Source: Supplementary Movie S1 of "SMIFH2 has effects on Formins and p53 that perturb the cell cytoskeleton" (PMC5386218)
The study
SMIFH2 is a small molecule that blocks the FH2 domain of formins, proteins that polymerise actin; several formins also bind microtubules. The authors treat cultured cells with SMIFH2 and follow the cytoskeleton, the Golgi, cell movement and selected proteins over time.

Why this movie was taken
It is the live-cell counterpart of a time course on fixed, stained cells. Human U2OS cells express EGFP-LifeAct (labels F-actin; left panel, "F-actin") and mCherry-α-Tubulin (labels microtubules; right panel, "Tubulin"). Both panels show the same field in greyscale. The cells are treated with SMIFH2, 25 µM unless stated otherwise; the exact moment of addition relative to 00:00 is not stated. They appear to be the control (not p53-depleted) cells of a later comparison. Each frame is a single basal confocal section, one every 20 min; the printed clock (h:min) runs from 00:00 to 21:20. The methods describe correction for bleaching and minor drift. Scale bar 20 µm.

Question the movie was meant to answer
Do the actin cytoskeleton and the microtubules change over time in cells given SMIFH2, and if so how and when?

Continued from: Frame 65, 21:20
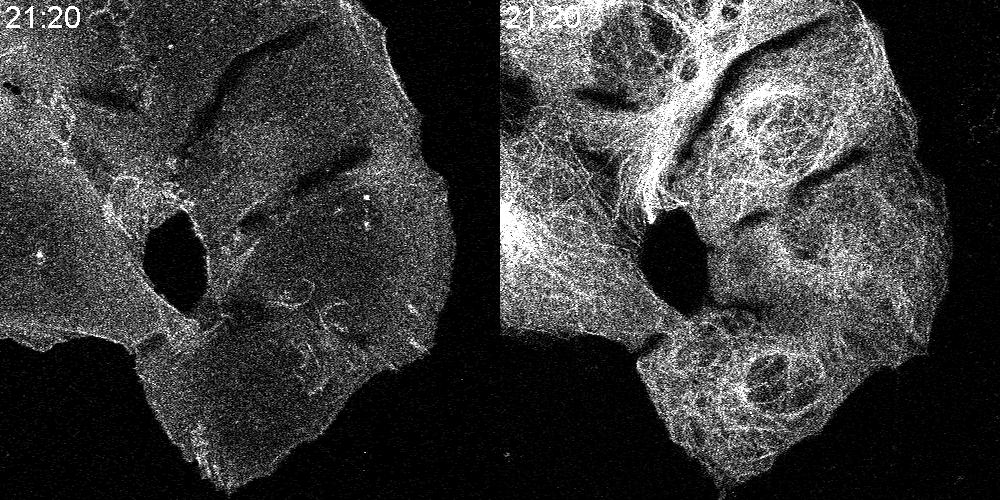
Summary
Formins elongate the unbranched filaments that myosin II gathers into stress fibres, and some also stabilise microtubules. These cells begin with stress fibres and microtubules radiating from presumed centrosomes. Microtubules change first: asters fade from about 00:40 while LifeAct bundles persist. From 01:20 to 04:00 the long fibres disappear, contacts open, and cell-covered area falls from about 71% to 58% of the field.

The cells then diverge. After 05:00 the left and large cells gather microtubules into curved arrays, whereas the lower cell by 06:20 and the upper cell by 08:40 show mostly an even tubulin haze. Filaments return in the upper cell from about 14:00 and the lower cell by 15:20. Actin bundles reappear in the left cell at 06:40–07:20 and 09:40–11:00, around the central gap from 13:20, and across the upper cells until about 17:40, then fade by 19:20. Ruffling and spreading continue throughout, even in cells with few resolvable microtubules, so protrusion needs neither long stress fibres nor an obvious microtubule array; branched, Arp2/3-built actin probably drives it. Covered area is back near 70% by 16:00–18:00. By 21:20 the cells surround a small gap, with few long stress fibres and microtubules curving around several nuclei.

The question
Yes for change, partly for how. Both systems change repeatedly rather than in one direction, and out of step. Asters go first (01:00), long actin bundles next (by 04:00). Actin bundles then return only locally and briefly (10:40, 15:40) and are mostly gone at 21:20. Microtubules are reshaped in some cells and probably depolymerised, then rebuilt, in others (lower cell at 08:40 and 17:40). Focus alone is an unlikely explanation, because the left cell keeps sharp filaments and LifeAct outlines stay sharp in the same sections, while tubulin brightness in the lower cell barely falls; a single section still cannot exclude some focal effect. Parallel p53-depleted cells given the same drug also lose filaments and rebuild them later. In other work from the same group, one 25 µM dose gives alternating loss and regrowth of both polymers, but replacing the drug every two hours gives persistent loss, pointing to drug decay (PMC10218792). This movie cannot test that: without an untreated control or addition time, SMIFH2 causation and true onset remain unproven here, and SMIFH2 also inhibits myosins (PMC8121067).

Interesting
First, one upper cell rounds by 00:20, blebs at 11:20 and apparently respreads without visible division. It could be leaving prolonged mitotic arrest. Confidence is low, since it is mostly out of field and an incoming neighbour could explain the spreading. Wider-field imaging with H2B and a cyclin B reporter would test this.

Second, neighbouring cells in the same dish differ: at 08:40 the left cell has thick microtubule loops while the lower and upper cells have mostly haze, and several cells later rebuild rings around probable nuclei (21:20) instead of asters. Differences in drug uptake, drug breakdown or stable-microtubule content could explain this. I am fairly sure of the pattern, not the cause. Confocal stacks with nuclear, γ-tubulin and EB3 markers, staining for acetylated and detyrosinated tubulin, and repeated dosing would separate these.

Third, LifeAct-rich folds travel along cell–cell borders (10:40) and later leave loops (21:20), suggesting ruffling where cells overlap. I am moderately sure of ruffling, less of overlap. Membrane and cadherin markers in three dimensions, with and without the Arp2/3 inhibitor CK-666, would test both.

